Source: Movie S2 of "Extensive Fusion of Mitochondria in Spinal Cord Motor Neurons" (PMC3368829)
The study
The authors culture spinal cord neurons from embryonic day 14 rats and infect them with a lentivirus encoding mitoKaede, a fluorescent protein targeted to the mitochondrial matrix. A brief local exposure to 405 nm light converts it from green to red, so that a chosen group of mitochondria can be marked and followed by live widefield fluorescence imaging.

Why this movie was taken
It follows one neuritic process in the first 30 min after marking. In the neurite experiments a circle about 30 µm across, at least 200 µm from a cell body, was converted; axon and dendrite could not be told apart. Left panel: green channel (unconverted mitoKaede), in grey. Middle panel: red channel (converted mitoKaede), in grey. Right panel: merge, green and red. The paper gives one image every 10 s; the printed clock runs from 00:04:29 to 00:18:19 (read as h:min:s) over 68 frames, or about 12 s per frame. Whether clock zero is the moment of conversion is not stated. Scale bar 10 µm. No drug is mentioned for this movie.

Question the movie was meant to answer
Over minutes, how do marked and unmarked mitochondria in a neurite behave, in position, shape and colour, relative to one another?

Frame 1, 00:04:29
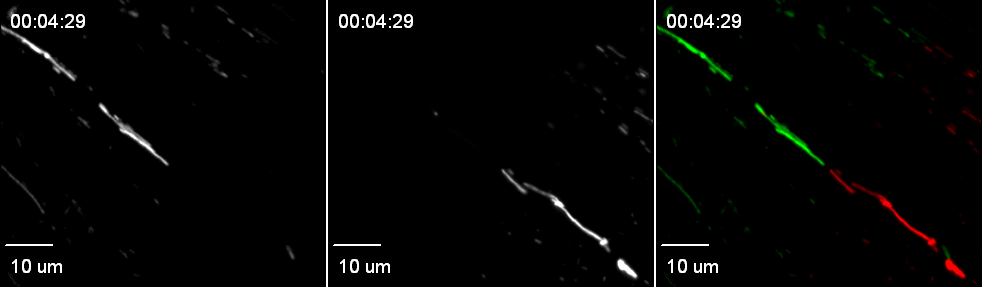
Mitochondria in a neurite are distributed along a narrow shaft, far from the soma. In neurons generally, kinesin and dynein carry some along microtubules while many stay anchored, and fusion (mitofusins for the outer membrane, OPA1 for the inner) and Drp1-driven fission remodel them. Here mitoKaede sits in the matrix, so its conversion marks the matrix contents. Transport would carry a mark intact to a new place, whereas fusion would let converted and unconverted protein mix inside one organelle. Overlap alone would not prove fusion, because organelles lying side by side in so thin a process can blur together in widefield.

At this moment the two populations are still largely segregated. Unconverted mitochondria form two elongated groups along one stretch of the process, and converted ones fill the next, with a short gap at the boundary. The threads reach 10–20 µm, though each may be several mitochondria overlapping or end to end. Exchange may already have begun: a faint converted spot lies on the far end of the nearer unconverted group, almost 20 µm beyond the boundary, and a small unconverted mitochondrion sits beside the brightest converted one. Both probably travelled there before this frame, but a single image cannot show that, or whether the spot has fused. Fainter mitochondria nearby, some of them converted, probably belong to neighbouring neurites.

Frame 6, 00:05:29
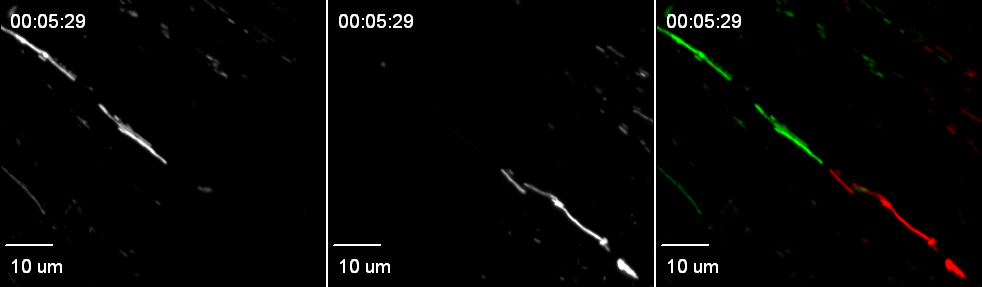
A few mitochondria are being hauled along the neurite past many that stay anchored, so the two populations are mixing in position first. The small unconverted mitochondrion travels about 23 µm through the converted stretch toward the boundary: roughly 0.6 µm/s for the first 30 s, then slowing, pausing and advancing again. The faint converted spot sits still for about 10 s, then within 20 s turns up roughly 15 µm farther along, across the gap on the more distant unconverted group, where it stops. A second small unconverted mitochondrion, beside the distant group, drifts the same way and then backs up about 2 µm in the last 10 s, away from the boundary.

All three move the same way, at speeds and with pauses typical of microtubule motors, but without knowing process type or polarity I cannot say whether kinesin or dynein drives them. The spot's departure shows that its earlier overlap was not lasting fusion, though brief contact with some matrix exchange remains possible. Likewise, the unconverted mitochondrion keeps its identity while passing the long converted thread, and the large groups barely change, consistent with docking.

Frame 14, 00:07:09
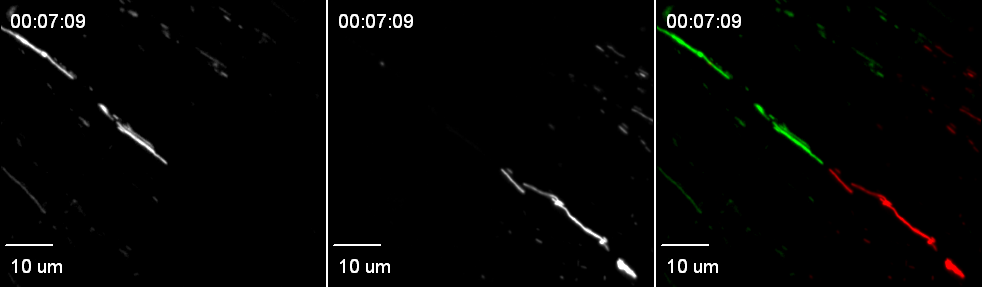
Small mitochondria keep shuttling while the long groups stay docked. The unconverted traveller moves about another 5 µm toward the boundary in 10 s, then is lost from view, probably among the nearer unconverted group, which thickens briefly at 5:59.

The second small unconverted mitochondrion reverses: it comes forward again beside the distant group at about 0.25 µm/s, then enters the gap at almost 0.5 µm/s. Something stays in the gap for about 20 s, longer and brighter at 6:09. By 6:19 a bulge has also appeared on the distant group, so at least two organelles are now involved; the extra one may be the first traveller, having passed right through the nearer group. A single bright body then waits at the distant group's end and, within the last 20 s, apparently crosses to the nearer group, whose end becomes brighter and thicker. The reversals suggest that opposing motors, or microtubules of mixed polarity, act on these organelles. The final overlap could be docking or fusion; two unconverted partners share a colour, so mixing would be invisible.

The converted spot stays parked on the distant group without visibly spreading its label, and the long converted threads gain no detectable unconverted signal.

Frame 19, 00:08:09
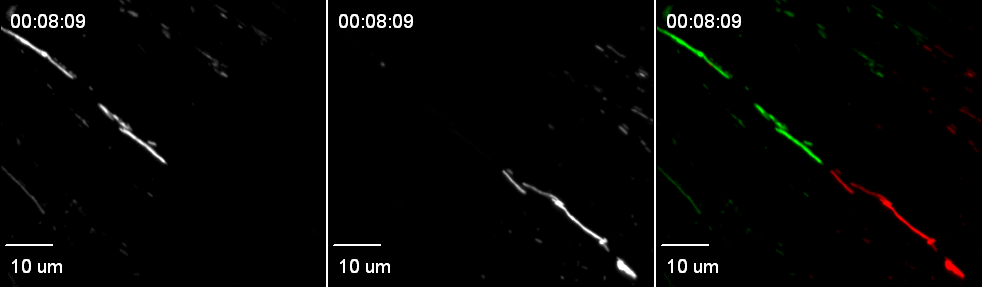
The short unconverted mitochondrion that appeared to join the near end of the nearer group has probably moved on, so that overlap was a brief stop rather than lasting fusion. The end thins again within 10 s, as a bright body appears roughly 6–7 µm farther along. A short mitochondrion then emerges beside the long thread, advances more slowly and parks for at least the last 20 s, several micrometres from the boundary.

The anchored group also rearranges, in both directions. Between 7:29 and 7:39 the bright stretch of the main thread extends about 3 µm toward the boundary, over the thread's previously dim tip, so a long mitochondrion overlapping that thread has probably slid forward. At the same time the thinner strand alongside loses its boundary-side end, and the remaining mass draws back by several micrometres. Overlapping mitochondria sliding past one another could explain both shifts. Fission is possible too: the short mitochondrion could instead be a piece cut from that strand, since the two overlap as they pass.

The visible ends of the main thread barely move. The converted spot stays put, and no transfer of label between the two populations is detectable.

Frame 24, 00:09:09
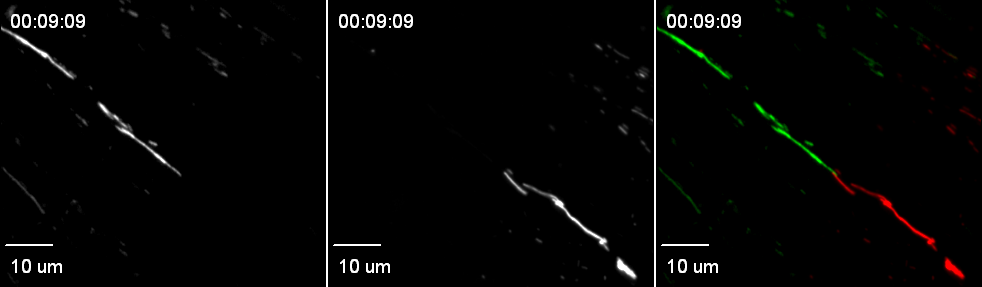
The unconverted and converted mitochondria now make contact, because a long unconverted mitochondrion slides forward along the nearer thread and across the boundary. Within 20 s its leading end projects as a thin tip about 3.5 µm long. The tip then slips back by up to 1 µm, recovers and creeps on to meet the first converted thread. The bright stretch where this mitochondrion overlaps the docked thread shifts too: its rear edge moves about 4 µm the same way, catching up with the hesitating tip, while the thread underneath stays put. One organelle is therefore probably being hauled over an anchored one, by a motor, rather than a single thread being stretched.

The slight colour overlap at the tip shows contact within widefield resolution, not fusion: neither thread has detectably gained the other's label beyond it.

The converted spot hops about 3 µm farther along the distant unconverted group, in one step of about 10 s, then parks again. It leaves no visible label behind, so its long stop was docking without detectable matrix exchange. The short unconverted mitochondrion stays parked.

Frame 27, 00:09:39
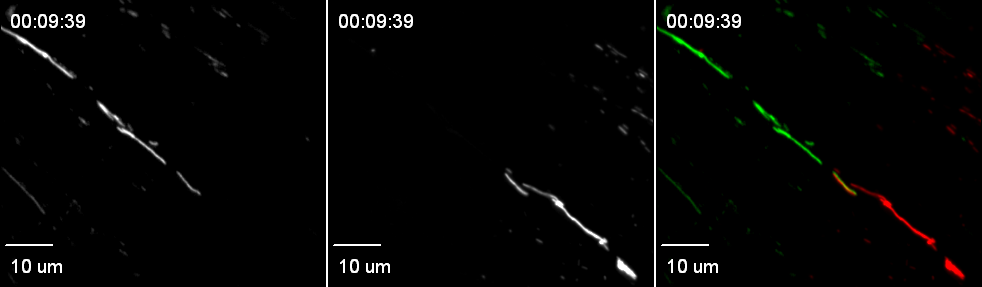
An unconverted mitochondrion slides clear of the nearer group and parks against the first converted one. It advances at about 0.3 µm/s for 20 s, roughly 6 µm in all, then slips back by about 0.5 µm. This is what a motor-driven run ending in docking would look like. The mitochondrion is about 7 µm long, and a gap of about 3 µm now separates it from its former neighbour.

The parting bears out the sliding seen as it approached. The bright overlap disappears as the mitochondrion advances, and the stationary thread ends just where it did before the slide began, without recoil. Two overlapping mitochondria sliding apart explain this better than pulling and fission, though fission is not excluded.

The newcomer now lies along nearly the whole short converted mitochondrion, so their signals coincide. This could be close apposition or fusion; with almost equal extents, there is no clear stretch in which to see label spread. If they separate, the colour each carries will be informative. The converted spot and the longer threads stay put.

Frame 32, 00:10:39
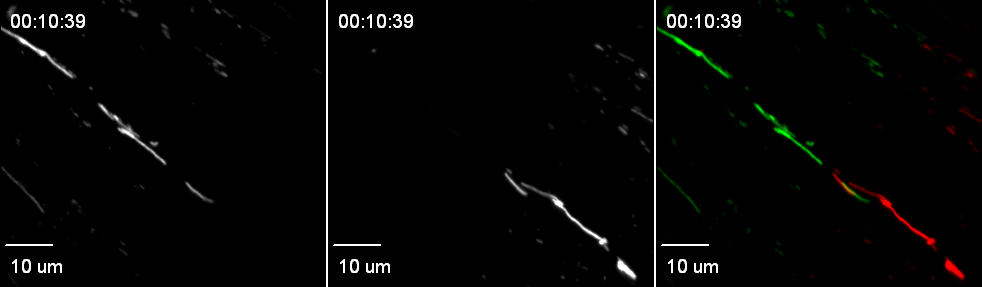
The overlapping unconverted and converted mitochondria begin to slide past one another with their labels intact, which argues that they were apposed, not lastingly fused. The unconverted one stays parked against the converted one for about 50 s, then in the final 10 s advances roughly 3 µm deeper into the converted stretch. Both its ends shift by a similar amount, so it is transported rather than stretched, at an average of at least 0.3 µm/s, probably by a motor re-engaging after docking.

Its partner stays put. The converted end it uncovers shows no detectable unconverted label, and its own leading end carries no obvious converted label, though about 3 µm of the two still overlap. Complete fusion should have let matrix protein spread along both; brief contact exchanging too little to detect remains possible.

Within the nearer unconverted group, the far strand thins while material gathers where the strands overlap, probably a small mitochondrion sliding toward the boundary. The short mitochondrion beside the group, the converted spot and the long threads remain docked.

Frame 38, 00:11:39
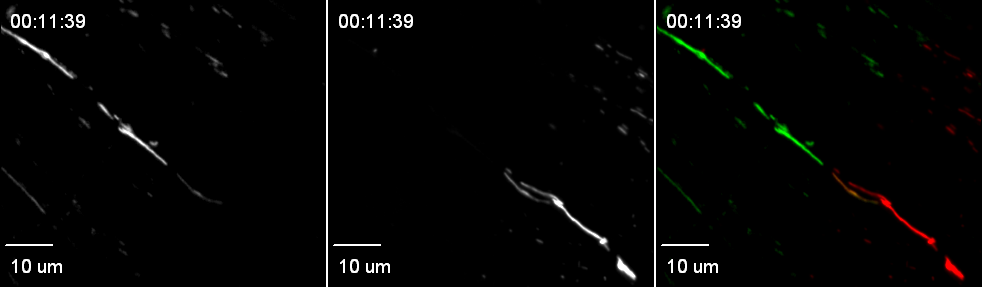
The overlapping unconverted and converted mitochondria now fuse and pool their matrix contents. Until 10:49 the unconverted one is still creeping forward about 1.5 µm; at that time a first faint trace of converted protein runs 1–2 µm into it, while the converted end it left behind is still free of unconverted label. By 10:59 both labels have spread in opposite directions: unconverted mitoKaede extends back over the previously bare converted end, and converted protein reaches the partner's leading end. Away from the overlap each signal dims as it occupies a joint thread about 11 µm long, as expected from dilution; sliding would not redistribute both labels this way.

The converted end is initially still richer in its own label, and the redistribution levels off by about 11:20–11:40. Fusion therefore opened around 10:49, while mixing took some 30–50 s, perhaps slowed by cristae or a narrow connection. A stretch of about 3 µm, where the partners overlapped, stays roughly twice as bright in both labels, so two parts of the fused organelle probably still lie side by side there.

The joint thread now reaches the long converted mitochondrion, which shows no unconverted label. Within the nearer unconverted group, the far strand parts from a small piece, consistent with sliding or fission.

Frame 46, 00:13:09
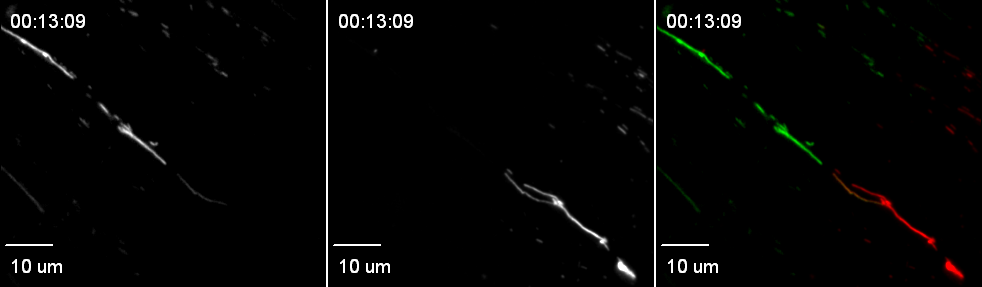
The newly fused mitochondrion remains a single, mixed compartment and now straightens out, while transport continues around it. Both forms of mitoKaede still run along the joint thread 90 s later and have not sorted back into separate organelles, which supports lasting fusion over overlap. Between 12:19 and 12:39 the doubly bright stretch evens out in both labels together, and the thread lengthens from about 11 to 12–13 µm. Two segments that had stayed side by side after fusion have probably slid out into one line. The leading end reaches the bright end of the long converted mitochondrion. That neighbour gains no clear unconverted label, nor does the joint thread brighten with converted protein, so this contact probably remains apposition: touching alone does not ensure fusion.

A small unconverted mitochondrion emerges beside the distant unconverted group at 12:39, moves about 4 µm to its end by 12:59, then enters the gap over another 4–5 µm in 10 s. This acceleration from about 0.2 to 0.5 µm/s fits motor-driven transport toward the boundary; an earlier bulge farther back may be the same organelle. The docked group and converted spot stay put. The general dimming at 13:09 is probably focus, not label loss.

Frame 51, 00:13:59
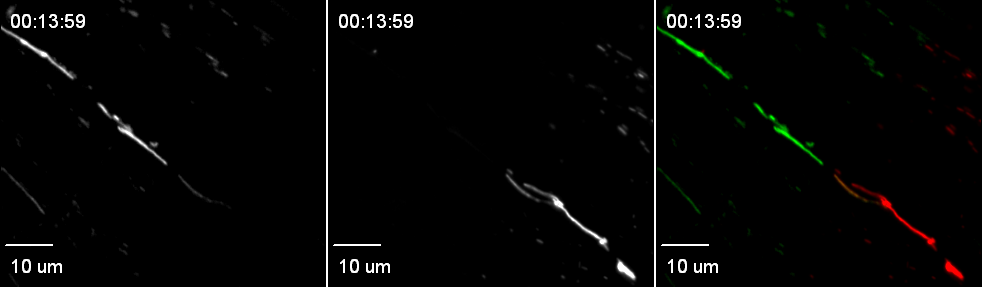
The small unconverted mitochondrion crossing the gap reaches the nearer group, but probably turns back once before entering it. Within 10 s it covers about 2 µm and merges visually with the strand's far end, which lengthens by about 1 µm. At 13:29 the strand is back to its former extent, and a faint bulge lies beside the distant group again; at 13:39 a faint body is in the gap once more. If this is one organelle, it went back about 10 µm and returned, as expected when opposing motors alternate. The strand then brightens at 13:49, and in the last 10 s the small piece beyond it suddenly brightens while the strand dims. A traveller moving about 3 µm would explain this better than fusion, which should have shared the added label along the strand. Still, all these partners carry the same label, so two organelles could have made these steps.

The fused thread still carries both labels, strengthening the case for lasting fusion, and hardly moves; the long converted neighbour still gains no clear unconverted label. The converted spot and the long threads remain docked. The brightness recovers gradually, supporting focus as the cause of the earlier dimming.

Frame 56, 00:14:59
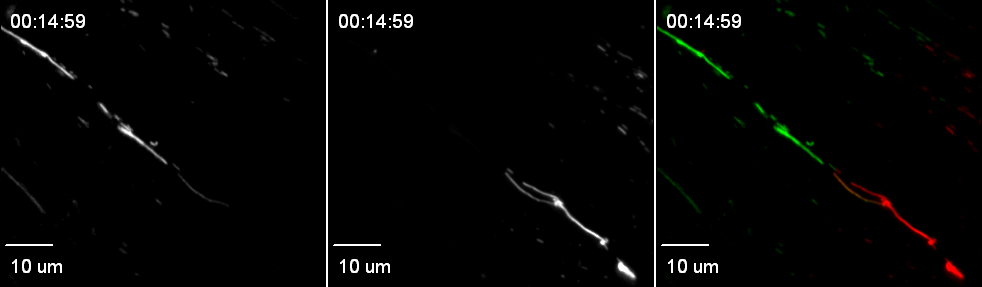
The small unconverted mitochondrion that had stopped beyond the far strand probably turns back, while a different one leaves the nearer group for the boundary. The bright body stays on the small piece until 14:09. At 14:19 the piece dims and the far strand brightens again; at 14:29 a short body lies at the tip of the distant group, and by 14:39 it sits beside that group's thread, 2–3 µm farther back. The adjoining overlapped mass gains nothing noticeable, so passage onward is not supported. One organelle would have covered about 14 µm in 30 s, at up to 0.9 µm/s, within motor range. It again stops at docked neighbours without lastingly fusing, although it cannot be followed while it overlaps them.

Meanwhile a faint body appears at 14:29 between the nearer group's thread and the docked short mitochondrion. It is gone by 14:59, when a short unconverted mitochondrion sits in the gap past the group's boundary end, close to the fused thread. If these are the same, it ran about 8 µm in 20 s, 0.4 µm/s; a piece released by fission is also possible, but the thread's tip has not visibly retracted.

The fused thread keeps both labels, now four minutes after fusing, and barely moves. The long converted neighbour still gains no clear unconverted label, while the converted spot and the short mitochondrion beside the group remain docked.

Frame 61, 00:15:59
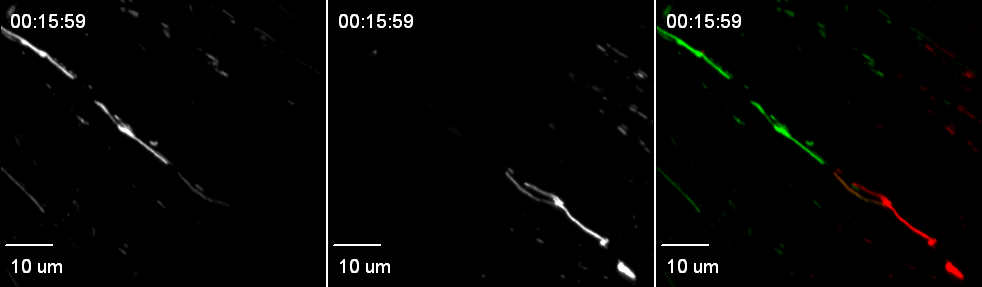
A longer unconverted mitochondrion now seems to run from the distant group to the nearer one. The distant group still bulges beside its main thread at 15:19. At 15:29 a strand about 5 µm long lies near the group's boundary-side end, and at 15:39 a faint thin thread has almost crossed the gap to the nearer group's far strand. If this is one organelle, it covers nearly 10 µm in 10 s, about 1 µm/s, faster than most earlier runs and still within motor range. By 15:59 a thin strand of similar length lies along the nearer group's boundary end and reaches about 1 µm past it. The traveller may have kept up its speed through the whole group, or another organelle may have emerged there. A thin bridge also joins the far strand to the main mass, where there had been a gap; it is too far from the boundary strand to be the same short organelle, so something else slid into place or joined end to end, which would look the same with only one label present.

The short mitochondrion in the boundary gap advances, parks beside the fused thread for tens of seconds, then moves about 2.5 µm to the free end of a parallel converted thread. It remains distinct, so passing close has not produced visible fusion. The fused thread keeps both labels, and the converted spot stays docked.

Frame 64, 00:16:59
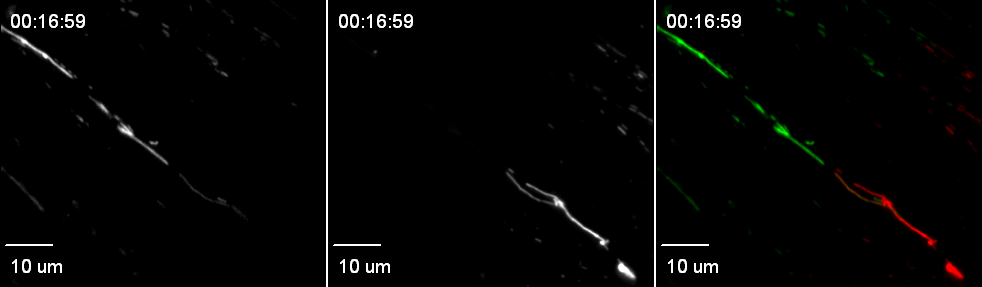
A thin unconverted mitochondrion crosses the boundary and probably runs on into the converted stretch. The strand already lying along the nearer group's boundary end creeps forward less than 2 µm by 16:19 and now spans the boundary gap. By 16:39 a strand several micrometres long lies beside the fused thread, and by 16:59 a thin one reaches about 5 µm past that thread's end, along the long converted mitochondrion. One organelle would have covered about 11 µm and then 7 µm in successive 20 s steps (roughly 0.5 then 0.35 µm/s), within motor range. The short mitochondrion parked there also moves about 4 µm forward by 16:19, so the identities could be confused.

The bridge to the far strand is gone by 16:19, and by 16:39 a thin tail 1–2 µm long projects from that strand's other end. A thin organelle lying along the strand has therefore probably slid back, away from the boundary, rather than fusing end to end; because bridge and boundary strand were present together, it is not the traveller. The unconverted label stops partway along the long converted mitochondrion, favouring overlap, although early, partial mixing or extension of the fused thread is possible. The fused thread stays mixed. The converted spot remains docked.

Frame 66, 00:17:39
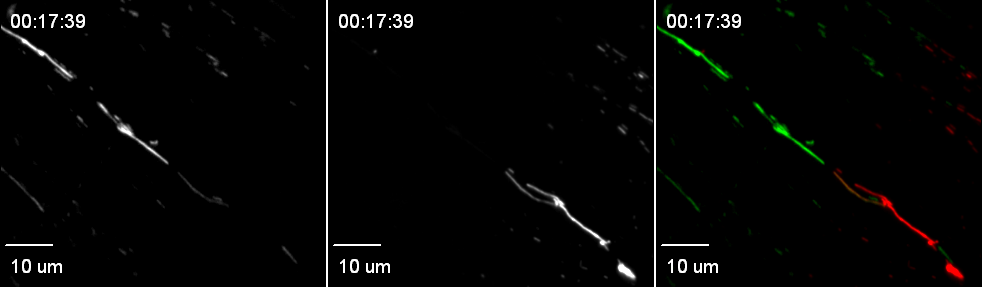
A slender unconverted mitochondrion completes its run along the long converted one without visibly fusing. Its leading end advances about 5 µm in the first 20 s and 8 µm in the next (roughly 0.25, then 0.4 µm/s), while its length stays near 4 µm. By 17:39 it lies in the gap between the long thread and the bright converted body beyond, with no detectable converted label. This motor-driven passage rules strongly against the extension and early mixing I left open last time; the fused thread stays behind, still mixed. Brief exchange too small to detect remains possible.

Traffic farther back changes direction too. A thin mitochondrion protrudes from the distant unconverted group at 17:19, then lies alongside its thread about 3 µm back at 17:39, suggesting a reversal, unless two organelles are involved. The nearer group's far strand loses its tail as a bridge to the main mass reappears, probably another organelle sliding forward, though fusion is not excluded. The converted spot stays docked.

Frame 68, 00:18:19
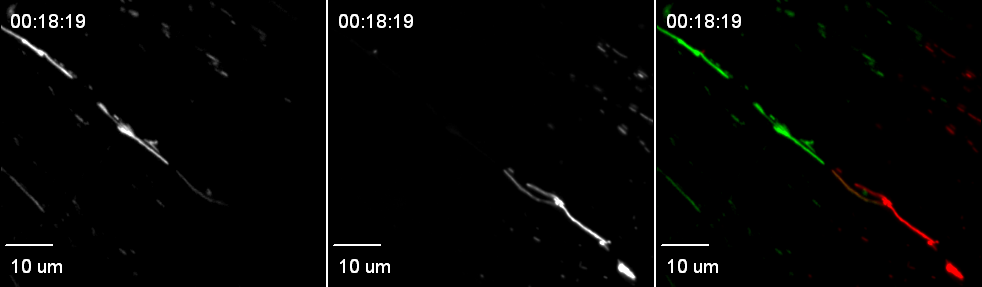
Transport continues through the final 40 s while the fused mitochondrion stays mixed. The slender unconverted traveller vanishes from the gap beyond the long converted thread by 17:59. At its earlier speed (about 0.4 µm/s) it would have passed the bright converted body and be leaving view; fusion with that large body, diluting its label, is a less likely alternative.

Beside the distant group, the thin mitochondrion turns forward again, about 2.5 µm by 17:59, then is gone by 18:19 as a strand of similar length (about 4 µm) appears along the nearer group's thread. If it is the same organelle, it ran about 20 µm at roughly 1 µm/s; one released from the nearer group is also possible. The short mitochondrion by the fused thread backs up about 2 µm, still unconverted.

The fused thread has now held both labels for over 7 min, whereas most passing contacts left labels unchanged: here, contact is frequent, but detectable fusion is selective.

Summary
In this neurite, long mitochondria stay anchored while shorter ones move past them in both directions. The travellers run at about 0.2–1 µm/s with pauses and repeated apparent reversals, as expected of microtubule motors. At 4:29 unconverted and converted mitochondria occupy separate stretches. By 5:29 a small unconverted mitochondrion has crossed most of the converted stretch, and a converted spot has moved onto the distant unconverted group. Transport thus mixes the populations in position first.

From about 7:39 an unconverted mitochondrion about 7 µm long slides along the nearer group; it touches the first converted one around 9:09 and is parked against it by 9:39. The pair keep separate labels until 10:39. A first trace of exchange appears at 10:49, and from 10:59 both labels spread through a joint thread about 11 µm long, levelling off by about 11:20–11:40, showing that they have fused. By 12:39 their remaining overlap has straightened out, lengthening the thread to 12–13 µm. The thread still holds both labels at 18:19, while later unconverted travellers pass it. The long threads barely move. Individual travellers were sometimes lost among docked mitochondria, so several tracks are only probable.

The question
The movie answers clearly for one pair and partly for the population. Marked and unmarked mitochondria mix by transport, and occasionally by fusion with exchange of matrix protein. The frames from 8:19 to 11:39 show approach, overlap and then redistribution of both labels. Persistence of both labels to 18:19 argues against chance overlap. Fusion was the exception: the converted spot and later passing mitochondria shared no detectable label, and from 16:59 to 17:39 a slender unconverted one ran the length of the long converted thread unchanged. Shape changed mainly where mitochondria slid apart, joined or straightened after joining; fission was never clearly resolved. Fusion between same-coloured partners, and brief exchange too small to detect, would be missed, so no reliable fusion rate follows from it.

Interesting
First, contact alone does not cause fusion. The successful pair touched for about a minute and a half before exchange, and in another movie of the study (Movie S3) a pair overlapped for several minutes before mixing. But the converted spot stayed docked for many minutes without sharing label, as did the fused thread's end at the long converted neighbour. Competence may differ between organelles, perhaps through membrane potential or OPA1. Such contacts need not be idle: in other cells, touching mitochondria can equalise membrane potential in an OPA1-dependent way without exchanging matrix protein (PMC3981180). That contact often fails is fairly sure; the cause is a guess. Potential dyes and OPA1 knockdown, scored per contact, would test it.

Second, mixing took some 30–50 s over about 11 µm, slow for a freely diffusing matrix protein; in other cells, photoactivated matrix GFP filled its compartments within about 2 s (PMC3981180). Cristae or a narrow connection might delay it, and Kaede's tetrameric size may contribute. I am moderately sure, from one event. Converting half of an established single mitochondrion and timing the spread, with faster imaging, would separate these.

Third, travellers often pause or turn back beside docked groups. Shared anchors such as syntaphilin, local calcium or crowding could explain this. Confidence is low, since tracks are ambiguous. Sparse labelling would test whether pauses cluster there; anchor knockdown or calcium imaging would test the mechanism.

